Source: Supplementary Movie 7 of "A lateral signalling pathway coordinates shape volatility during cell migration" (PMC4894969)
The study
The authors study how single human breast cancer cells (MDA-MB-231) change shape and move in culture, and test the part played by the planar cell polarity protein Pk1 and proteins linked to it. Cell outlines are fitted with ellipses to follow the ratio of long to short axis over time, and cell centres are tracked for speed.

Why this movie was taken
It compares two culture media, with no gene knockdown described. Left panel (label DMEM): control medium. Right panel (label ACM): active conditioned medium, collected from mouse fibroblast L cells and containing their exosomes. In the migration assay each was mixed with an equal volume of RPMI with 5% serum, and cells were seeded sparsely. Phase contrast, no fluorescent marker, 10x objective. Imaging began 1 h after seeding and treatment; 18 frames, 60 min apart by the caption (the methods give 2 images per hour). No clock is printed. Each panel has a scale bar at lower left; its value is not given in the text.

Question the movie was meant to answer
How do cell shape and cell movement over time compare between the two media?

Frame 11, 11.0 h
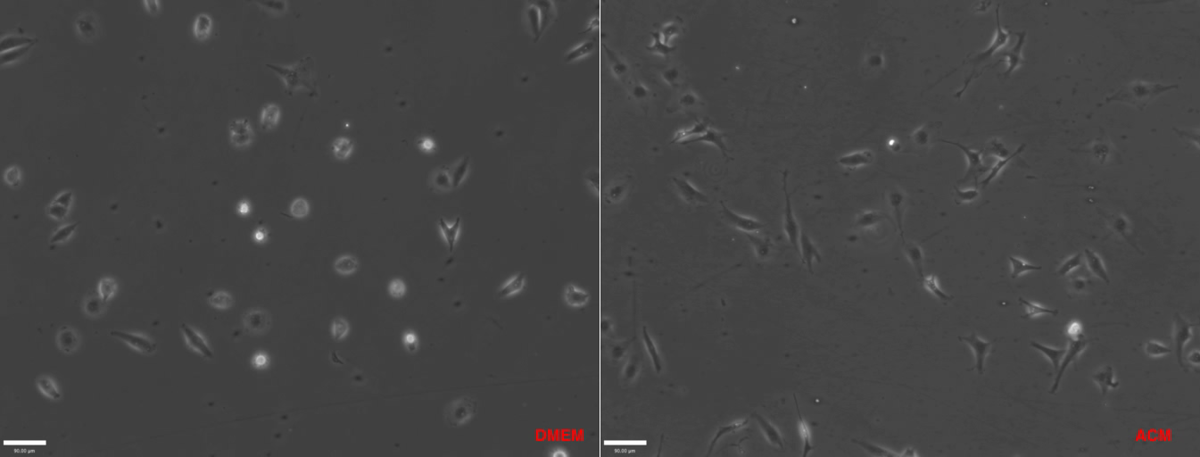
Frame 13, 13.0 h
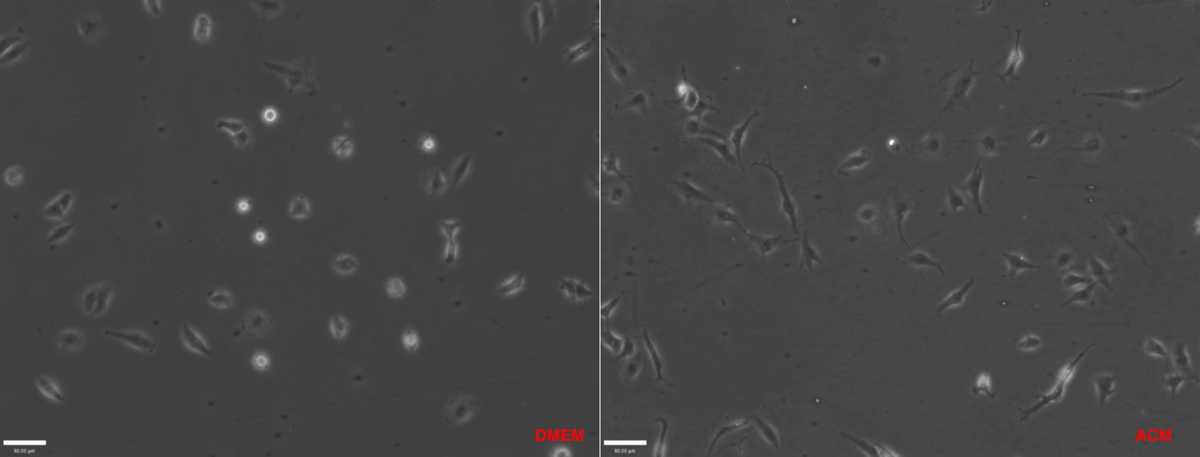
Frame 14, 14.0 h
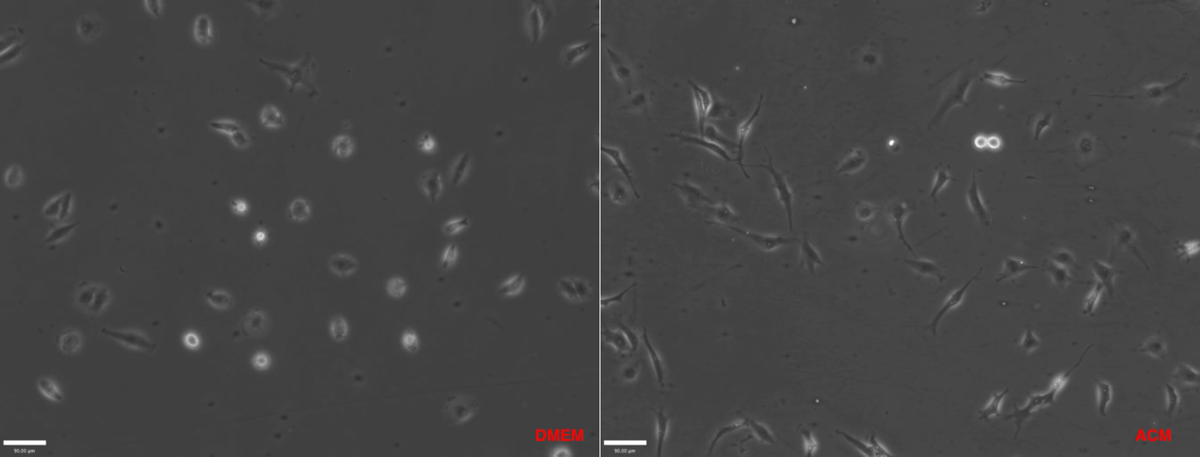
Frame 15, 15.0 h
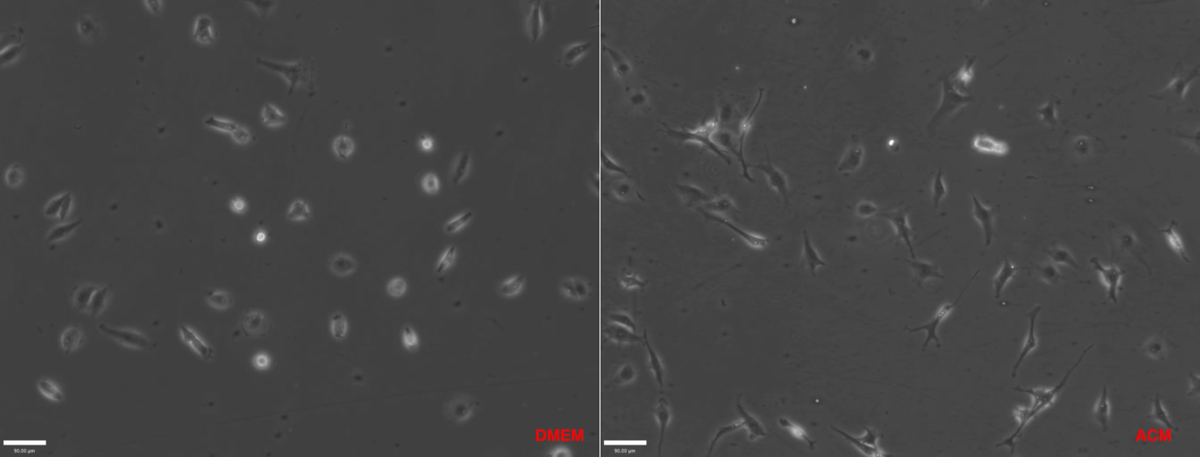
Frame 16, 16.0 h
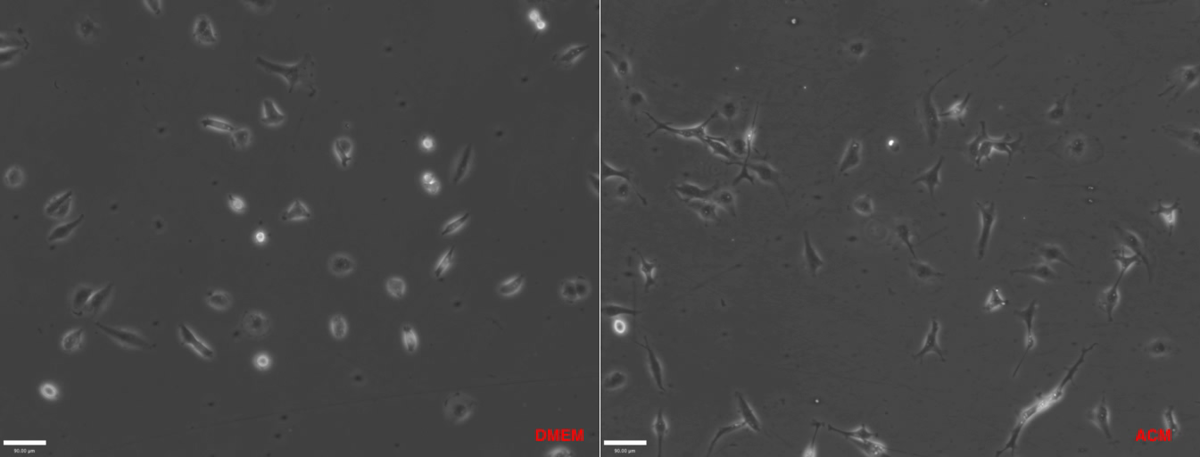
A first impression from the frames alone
ACM cells that start dispersed assemble into end-to-end chains. Seen: from about 11 to 15 h several spindles line up obliquely between the upper-left group and the centre. By 16 to 18 h, tip-to-tip chains lie at the upper left and lower right. Cells in DMEM form no comparable lines. Inference: following, cell adhesion, matrix trails or unseparated daughters could each build them. If real, ACM changes collective organization as well as single-cell motility, which single-cell ellipse fits would miss or distort.

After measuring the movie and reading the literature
Breast cancer cells briefly line up end to end
In one movie, a few breast cancer cells given fibroblast-conditioned medium touched tip to tip more often than chance at the last hour, but the rows were two or three cells long, loose, partly made of early neighbours, and not shown to be caused by the medium.

Do breast cancer cells in fibroblast-conditioned medium, seeded sparsely, gather into end-to-end chains? Only in part, and an effect of the medium is not shown. The tests that would show it failed or lacked power: per possible elongated pair, ACM and DMEM do not differ (7 of 780 against 1 of 171, P=0.56), nor do ACM and ACM-treated siCtrl (P=0.12); the excess is absent at the same hour in the 3 other ACM-treated fields, all from Movie 8.

What is seen. At frame 18, 12 of 55 ACM cells take part in 7 end-to-end links, where randomly turned or placed copies of the same cells give 0.4-0.5 (P=0.002). At frame 13 there are 2 links, borderline, in one row of three; at frame 5, one, as expected by chance. Connected objects over 200 µm rise from none at frames 1-5 to 2-5 at frames 13-18, and never occur in DMEM, but that measure merges any touching cells. Marking was not blinded, and tip jitter of 3 px leaves about 4 links, 5 px about 2.

What the first reading overstated. Strict groups never exceed three cells, and one of the two at frame 18 is a V, not a row. The lower-right row did not start dispersed: its core pair lay 54 µm apart at frame 1 and touched by frame 2, and another cell joined near frames 14-15. The oblique row of frames 12-13 has broken into a side-by-side cluster and a loner by frames 16-17; the later upper-left row forms as two overlapping cells slide lengthwise. Rows of neighbours also exist at frames 1 and 4-5.

Best account, inferred: motile, elongated, weakly cohesive cells meet, or stay near early neighbours or daughters, touch tip to tip for some hours and part. Adhesion, alignment, kinship and trails are untested. In Movie 8 siCtrl a touching row of about four cells at frame 16 is a compact cluster an hour later, by eye. Against this account, siCtrl and siSmurf2 cells are also elongated yet show no excess at frame 18. Published work on this line reports pairs that remain together after division or form by encounter in low-density culture (PMC8491951); its doublets rotate rather than form rows.

The source paper treats the assay as single-cell random migration and plots shape and speed; no contact analysis was found in the parts opened. Density-matched fields, frequent frames and a membrane marker are needed to say whether the medium does more than elongate cells.

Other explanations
1. Specific ACM-driven chain organization (about 10%). For: the frame-18 excess, and more long objects than DMEM. Against: excess in 1 of 4 ACM-treated fields; ACM vs siCtrl per elongated pair P=0.12, vs siSmurf2 P=0.16, vs DMEM P=0.56; rows dissolve.
2. Only daughters that failed to separate (about 10% as the full account). For: paired bright bodies of frames 9-10 appear to travel together to about frame 14; 14 more cells annotated at frame 18 than at 5, though edge entry adds cells too. Against: the oblique row of frames 12-13 gathers cells from separate positions. Lineage was not tracked to certainty.
3. Annotation bias, or one long cell counted as two (about 10%). Bright overlapping cells make the lower-right boundaries uncertain; tips were not marked blind; 5 px jitter leaves 2.4 links with a range reaching 0.
4. Contact guidance by dish scratches (under 5%). Scratches run upward to the right or nearly level; the upper-left rows run downward to the right and the lower-right row is steeper. By eye, not measured.
5. Matrix trails or leader-follower migration. No marker, 60-min spacing: not testable.

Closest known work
Nearest: PMC8491951 (opened at passages): same cell line, low-density 2D culture; dispersed pairs arise because daughters prefer to stay together and by random encounter. Same: persistent cohesive pairs. Differs: doublets rotate, no conditioned medium, no end-to-end rows in the passages read. Left as new: only that 12 of 55 cells are linked end to end above chance in one frame, including one row of three.
PMC6541620 (opened at passages): same ACM motility assay at very low density; speed measured; no hit for chain or cell-cell contact.
PMC10163820 (opened at passages): Vangl/PCP in collective breast cancer migration by scratch and organoid assays; no sparse rows in the passages read.
PMC5507894 (abstract only): model in which cell shape and contact inhibition govern collective behaviour.

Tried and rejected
Tests the ACM claim needs and that came out against it or could not be run: link rate per elongated pair, ACM vs DMEM (P=0.56), vs siCtrl (P=0.12), vs siSmurf2 (P=0.16); repeat of the excess in other ACM-treated fields at frame 18, 0 of 3. Not run: blinded marking, contact durations over all cells, full lineage tracking, link statistic at frame 16 of either movie (rows there are by eye only). Cannot be run here: density-matched replicate fields, cadherin or matrix stains.
Rejected: clustering of cell centres (nearest-neighbour distances within the random range); steady growth into long chains (longest strict group is 3; the row of frames 12-13 dissolves). A first segmentation printed no results and was redone with a faster background step. Searches in checks found nothing closer; checks found PMC8491951.

